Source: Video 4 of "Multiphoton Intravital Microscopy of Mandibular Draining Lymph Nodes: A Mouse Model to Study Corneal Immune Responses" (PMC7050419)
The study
The authors surgically expose and stabilise the mandibular lymph node, which drains the cornea, in living anaesthetised mice, keep it at about 37 °C, and film immune cells in it by multiphoton microscopy, with or without a corneal transplant.

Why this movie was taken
It is the steady-state (no transplant) recording of the parafollicular area (T cell zone). The mouse expresses YFP under the CD11c promoter, used to label dendritic cells (shown green). Second harmonic generation, used in the study for capsule collagen, is shown blue in related images; the caption does not explain the blue and cyan signal here. A title card opens the file, then one 3D-rendered view in a box follows, with a clock and a colour bar labelled "Time", whose use is not explained. Stated acquisition: volumes 70 × 596 × 596 µm, 3 µm z-steps, every 30 s for 30 min. Scale bar 50 µm.

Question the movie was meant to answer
How are CD11c-YFP cells distributed in this area, and what shapes and movements do they show at steady state?

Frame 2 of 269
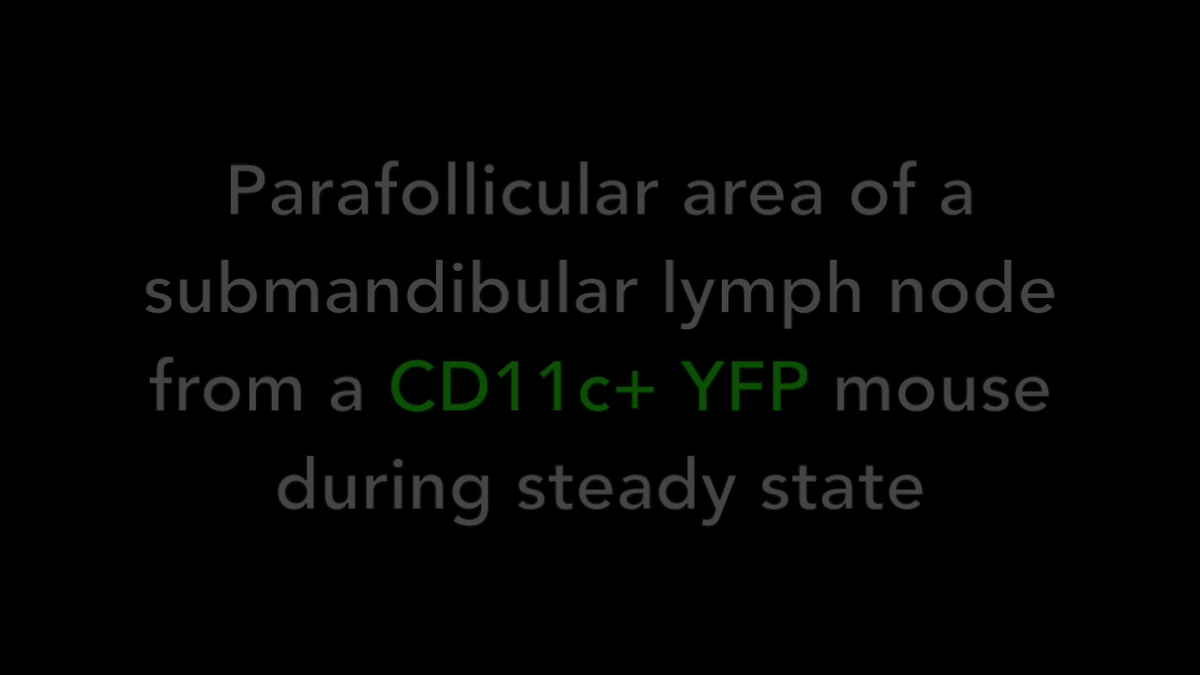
The mandibular lymph node filters lymph from the head, including the eye, and its parafollicular T cell zone is where dendritic cells show antigen to passing T cells. Work in other lymph nodes shows that T cells enter through high endothelial venules and crawl quickly along a scaffold of fibroblastic reticular cells, guided by CCL19 and CCL21 acting on CCR7. Dendritic cells there include residents and migrants from drained tissue. Many sit on this scaffold and move their bodies little while extending and retracting dendrites, so each can touch many T cells, whereas newly arrived migrants tend to travel more.

Here YFP driven by the CD11c promoter marks mainly dendritic cells, although some macrophages and other leukocytes can also express CD11c. T cells carry no label, so their contacts can only be inferred. With no corneal transplant, the recording should give a baseline for how the YFP-positive cells are spaced, shaped and moving, against which a response to a graft could be judged.

The opening title identifies the node as being at steady state, meaning unchallenged rather than inactive. No tissue is visible yet, so the cells' distribution and behaviour remain to be seen.

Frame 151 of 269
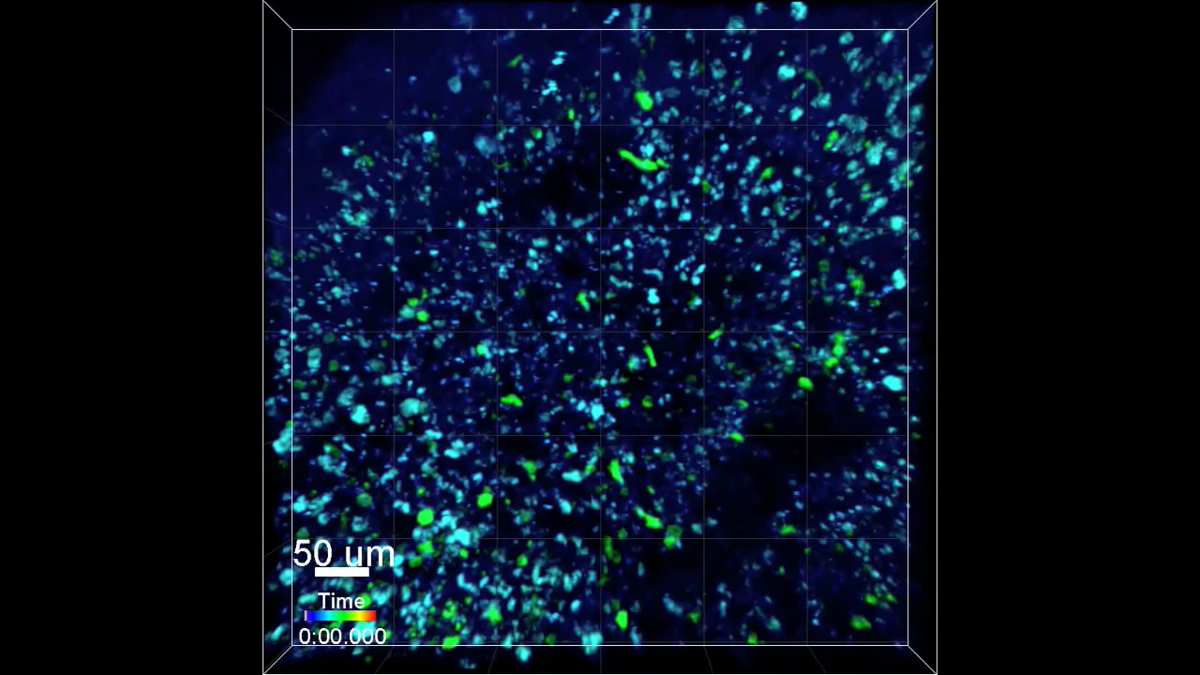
At the start of the recording, the unchallenged T cell zone already holds many YFP-positive cells, scattered mostly singly and more crowded toward one side of the volume. Such spacing would let a modest number of antigen-presenting cells sample many of the unlabelled T cells presumably passing between them.

Their shapes differ: some bodies are compact and about 15 µm across, while others are stretched, one to roughly 45 µm. The elongated cells may be crawling or aligned along stromal fibres, but shape alone cannot show this. Few fine dendrites are visible, perhaps because thin processes are too dim to resolve.

A second, more abundant population of fragments and cell-sized bodies lies among them. It could include autofluorescent macrophages, cells with YFP overlapping another signal, or collagen, so I would not count it as dendritic cells. Signal-poor patches might be vessels or tissue lacking these cells, or simply poorly imaged. The clock still reads zero, so motility cannot yet be judged.

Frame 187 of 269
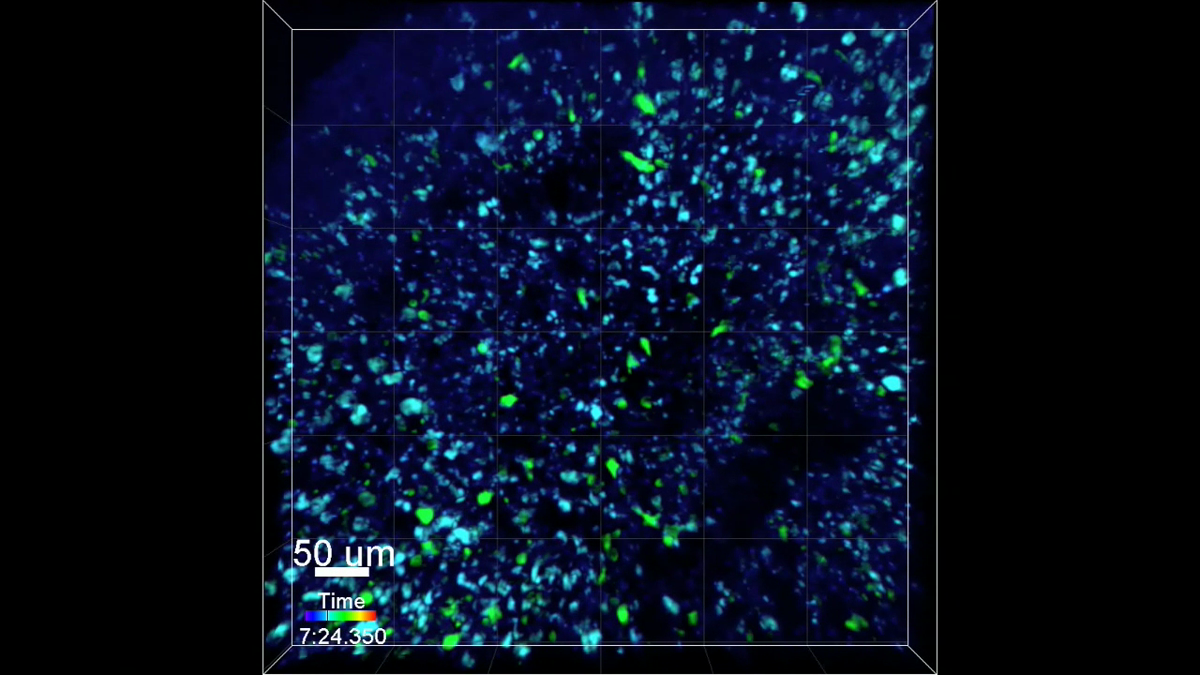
Over the first seven and a half minutes, most YFP-positive cells hold their positions while remodelling their outlines. A central elongated cell rounds up, and the long cell beside the upper signal-poor patch shortens by about 4 µm and thickens without travelling, which weakens the idea that its stretched shape meant crawling. In the lower zone, a one-armed cell sprouts a second arm after about five minutes. This probably reflects actin-driven extension and retraction by cells anchored to stroma or neighbours, a way to probe passing T cells without migrating.

Not all is static: near the upper edge, a small YFP-positive cell under 10 µm across crawls about 22 µm at roughly 3 µm per minute, while its surroundings stay in place. It could be a newly arrived dendritic cell or another CD11c-expressing leukocyte. Beside the central elongated cell, a mixed-signal body present from the start puts out a thin process and looks more purely YFP-positive as its other signal falls, so no new cell need have arrived.

Much of the more abundant second population stays put. T cells in other nodes average more than 10 µm per minute (PMC4865483), so autofluorescent resident cells or matrix fit better.

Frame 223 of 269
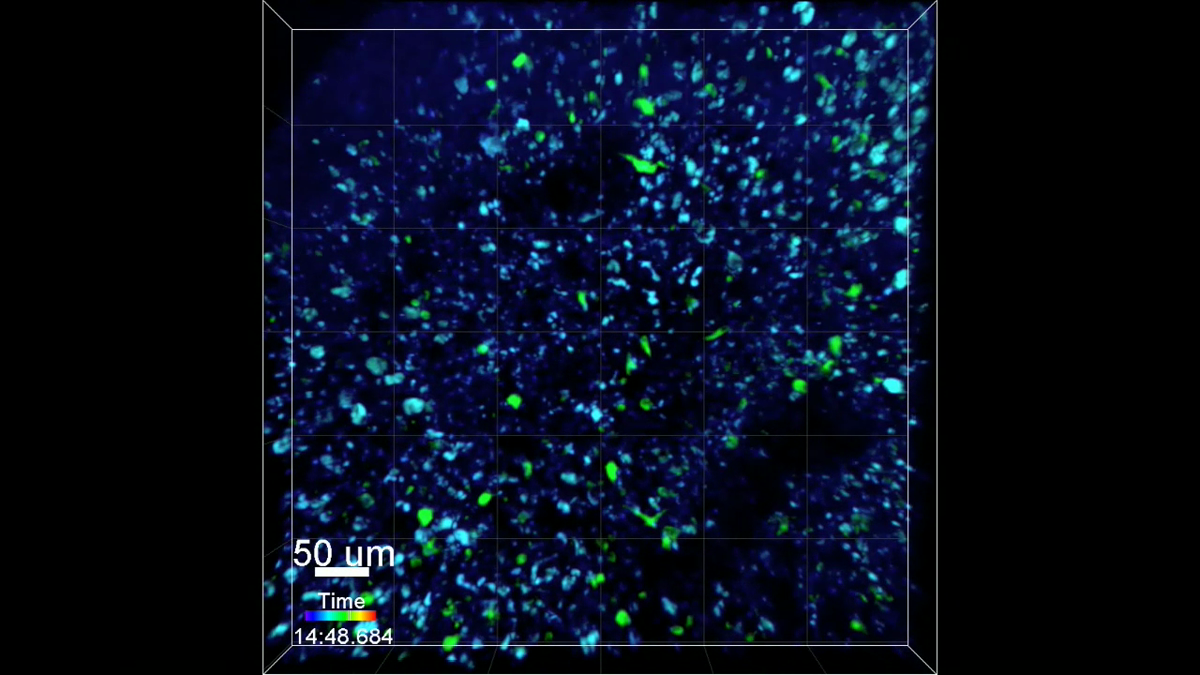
Most larger YFP-positive cells survey from fixed posts, reshaping more than they travel, while a few small ones crawl. The long cell beside the upper signal-poor patch keeps its place but tapers into a thin process at its patch-side end. The branched lower cell lengthens its newer arm from about 11 to 18 µm, and a cell right of centre narrows from a compact body to a spindle. These extensions correct my early impression that dendrites are scarce. Actin remodelling probably drives them, letting each cell sweep more space for T cells, though no contacts can be seen.

The small cell from the upper edge travels another 27 µm or so, at about 3.6 µm per minute, and comes alongside a second-population body. A second small cell, above and left of centre, brightens at about 11 minutes and covers roughly 14 µm in under four minutes. The compact left-central cell moves only about 6 µm, largely undoing an earlier shift.

In the cluster at the right, bodies that blurred together become more separate. The two central bodies remain distinct, favouring neighbouring cells. Much second-population signal dims across the field from about eight minutes, probably through signal level or focus rather than departure.

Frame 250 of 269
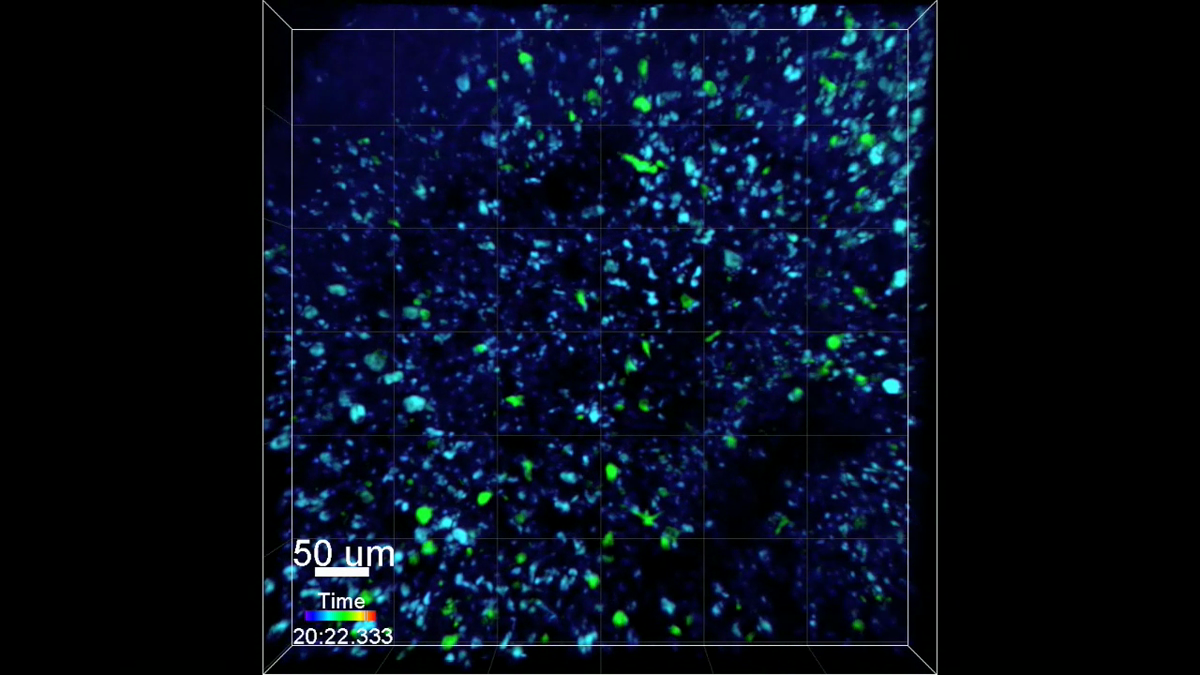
Most YFP-positive cells remain at their posts and remodel, while a small subset travels. The long cell beside the upper signal-poor patch holds its site as its body becomes lumpier. The branched lower cell keeps the arm that runs past a second-population body, but draws its newer arm back from about 18 to 11 µm while a short lobe buds beside it; a faint thin tip then starts out again. The spindle right of centre shortens. One cell in the right-hand cluster rounds up almost in place, whereas another just above it stretches out. Such unsynchronised changes fit each cell adjusting its own cytoskeleton, rather than the tissue contracting.

The small cell above and left of centre crawls about 19 µm, and the one from the upper edge about 19 µm in another direction, each at 3 to 4 µm per minute. On the right, a YFP-positive body that had emerged beside a large second-population body moves some 16 µm away from it. These cells share no heading, so each appears to search independently rather than follow one gradient.

A compact cell in the right-hand cluster fades over several minutes, leaving a second-population fragment that already lay beside it, and a body near the upper-right edge brightens. Movement in depth or changed shape could explain both.

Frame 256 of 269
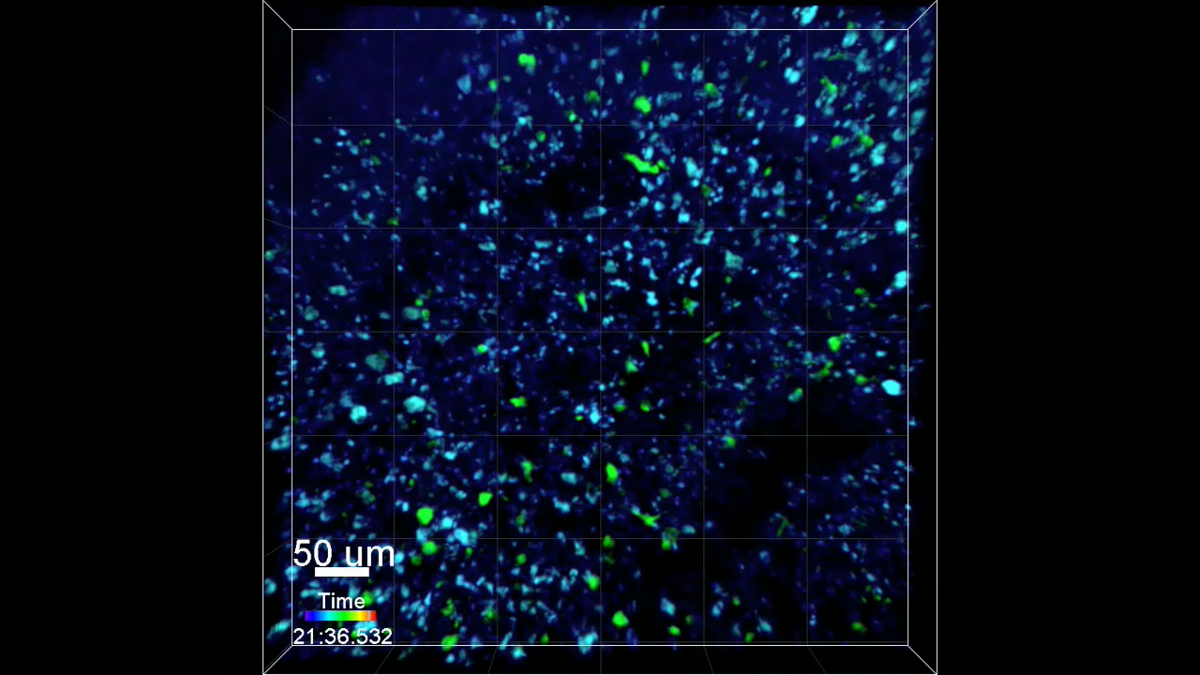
Within about 75 seconds, the larger YFP-positive cells reshape while barely travelling, so dendrite tips here can change within a minute or two, much faster than these cell bodies move. The branched lower cell, which had shortened its newer arm, pushes the tip out by about 3 µm to a reach of roughly 17 µm, then thins it to a faint thread, so its earlier retraction was probably part of a cycle rather than withdrawal. The crawling body on the right stops advancing, becomes dimmer and shows a thin tail on the side it came from. The small cell above and left of centre also stops after its long crawl, as if these cells alternate travel with pauses. The rounded cell in the right-hand cluster loses its smooth outline, and a compact cell near the upper edge becomes two-lobed; that suggests a protrusion or overlapping neighbour, with no evidence of division.

The compact left-central cell shifts by about 2 µm, little more than its shape change could produce. A brief field-wide brightening midway does not reflect reporter expression; it can unmask faint tips, and makes small intensity changes weak evidence of movement in depth. Unlabelled T cells may be what these arms sample, but no contact is visible.

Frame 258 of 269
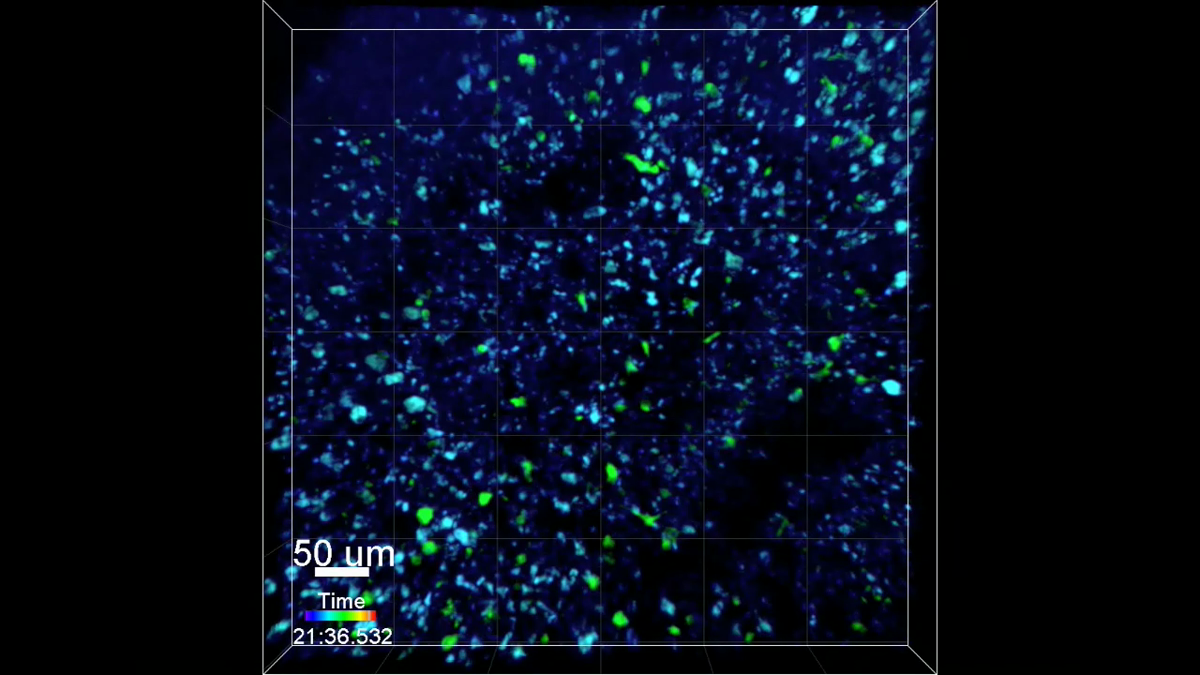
The YFP-positive cells show no resolvable change here, and none should be expected: the clock stays at 21:36.532, so these frames show a single time point and no tissue time has passed. The long cell by the upper signal-poor patch, the branched lower cell with its extended arm and the compact left-central cell keep the same outlines and positions. This is neither evidence that dendrites paused nor a test of how long an arm persists.

The held view does show how closely the two populations mix. Left of centre, small YFP-positive bodies lie against a larger body of the second population, and others nearby partly overlap such bodies. They could be dendritic cells beside resident macrophages, or one cell giving both signals. Because the rendering projects about 70 µm of depth, they may also simply lie above one another, so contact cannot be claimed.

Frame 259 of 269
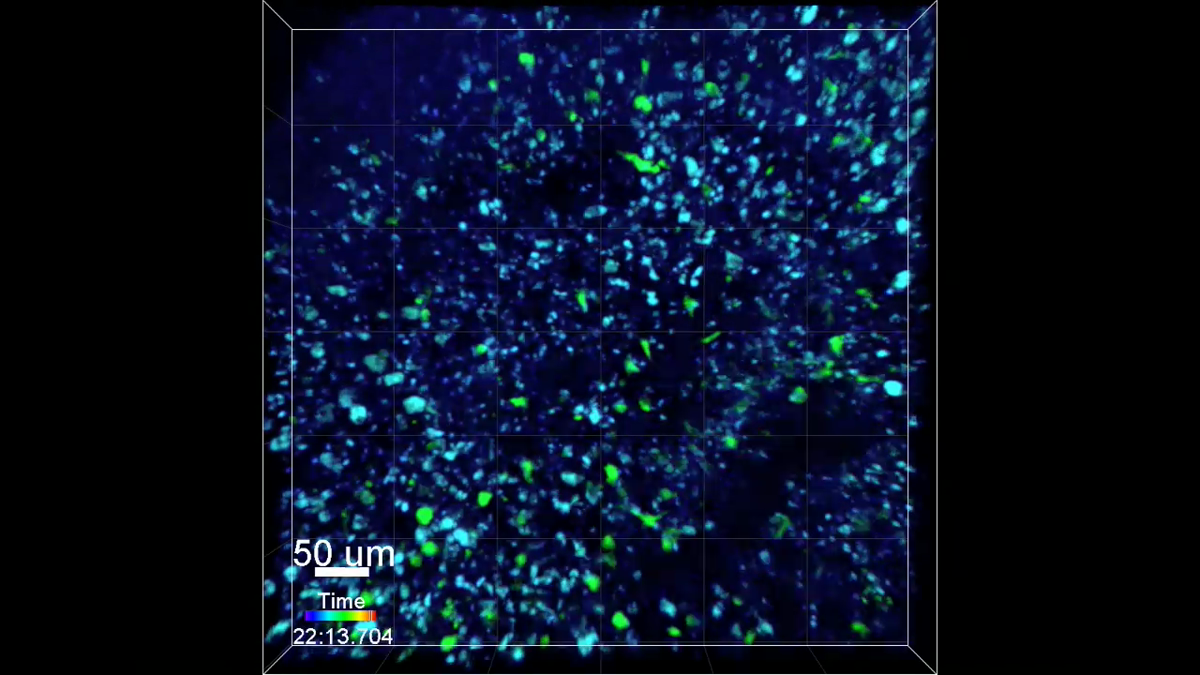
Within 37 seconds the YFP-positive cells keep their stations while some outlines change, consistent with continued probing. The compact left-central cell moves only about 1 µm, and the small cell above and left of centre stays paused. In the right-hand cluster, the body that had rounded up becomes broader and more wedge-shaped. The body that had crawled away from the large second-population body now shows a continuous tail reaching back toward it. A fainter version of that tail was present before, so this is probably a trailing process made easier to see; contact cannot be resolved. The patch-side tip of the long cell seems 2 to 3 µm longer and the newer arm of the branched cell is easier to see, but neither can be called growth here.

Dim bodies of both populations brighten together across most of the field, most obviously along the edge of the right-hand signal-poor area, as in the brief brightening 74 seconds earlier. Most of these bodies were already visible in the same places, and the tissue shifts by less than 1 µm sideways. Simultaneous arrival of so many cells is implausible; a change in signal level fits best, although a slight shift in depth could add to it.

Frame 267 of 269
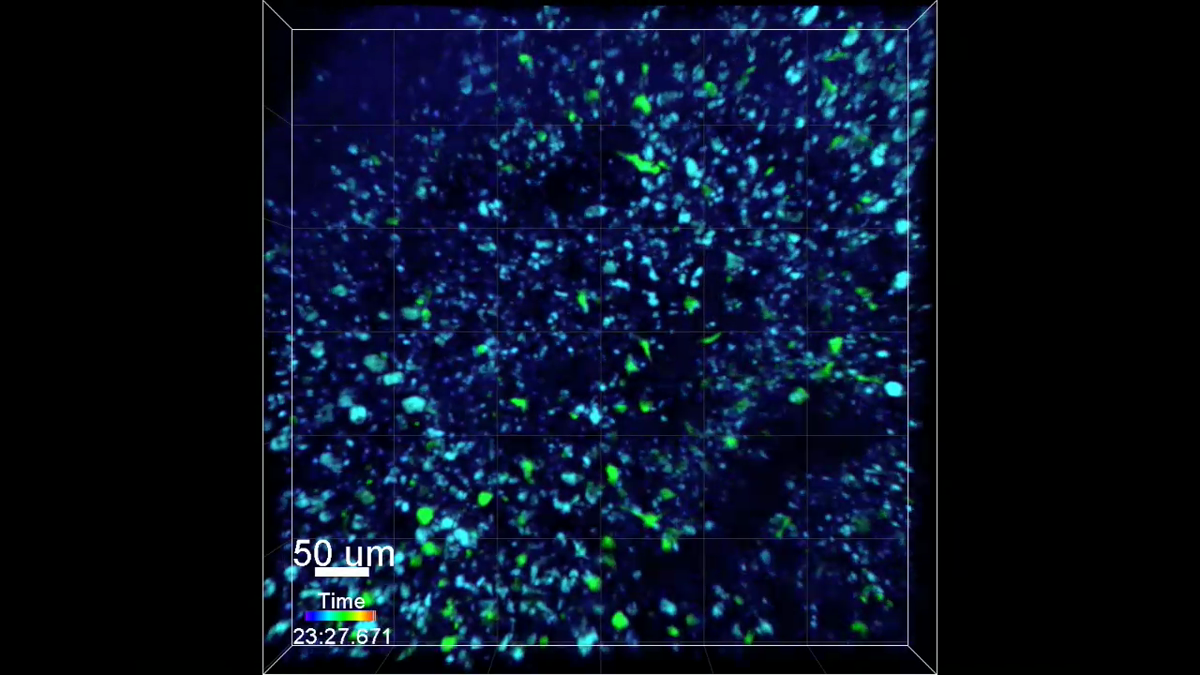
The YFP-positive cells continue low-level probing over the next 74 seconds, and most of them hold both place and general form. The thin rod-like cell right of centre bends into a shallow arc without leaving its site, and the wedge-shaped body in the right-hand cluster becomes slightly more compact. Near the upper edge, the two-lobed body shrinks and a small neighbour fades, through retraction or slight movement in depth.

The branched lower cell treats its two arms differently. The newer arm loses its thin tip and is reduced to a stub of about 11 µm, even though the field is brighter and a faint tip should be easier to see, so this is probably true retraction. The arm running past the second-population body keeps a reach of about 17 µm. One process may thus be held by adhesion to stroma or a neighbour while the other probes freely, though no attachment is visible.

The small cell above and left of centre stays paused, and the tailed body on the right holds its place. The field-wide brightening also persists, so the still-visible dim bodies around the right-hand signal-poor area say little about cell behaviour. No directed migration emerges, as expected of an unchallenged node.

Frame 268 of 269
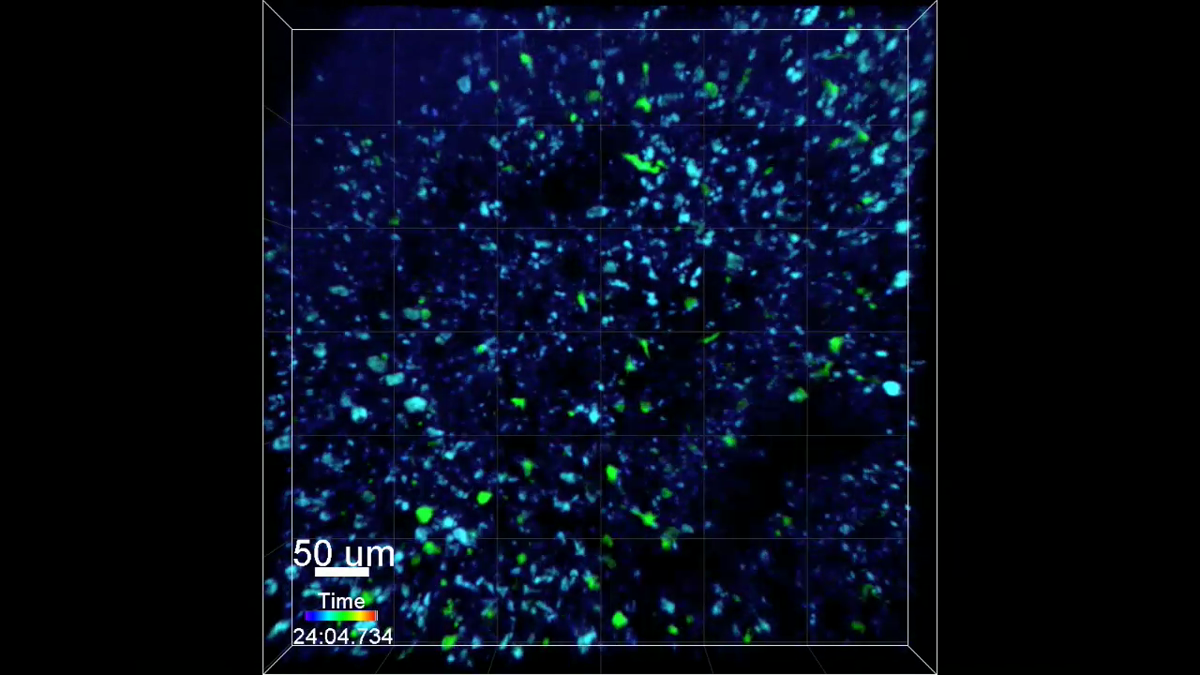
The YFP-positive cells stay at their posts over these 37 seconds. The branched lower cell draws its newer arm in to about 9 µm, completing a retraction that began over the previous two minutes, while its body stays bright and in place. That fits a temporary probe that extends, thins and withdraws. Its other arm also looks about 2 to 3 µm shorter, but general dimming could hide the tip. The arc-shaped cell right of centre and the wedge-shaped cell hold their forms, and the small cell above and left of centre stays paused.

The whole field dims in one step, back to about the level seen before the brightening. Along the right-hand signal-poor area, dim bodies of both populations sink from view together, the tailed body's process reads as faint beads, and a nearby YFP-positive body shows as two small spots, much as they did before the field brightened. So many cells would not leave at once, and brighter bodies persist in the same places, so a change in signal level fits better than departure. Near the upper-right edge, one YFP-positive body stands out more, probably because overlapping second-population signal has dropped. These changes are therefore weak evidence of dendrite behaviour.

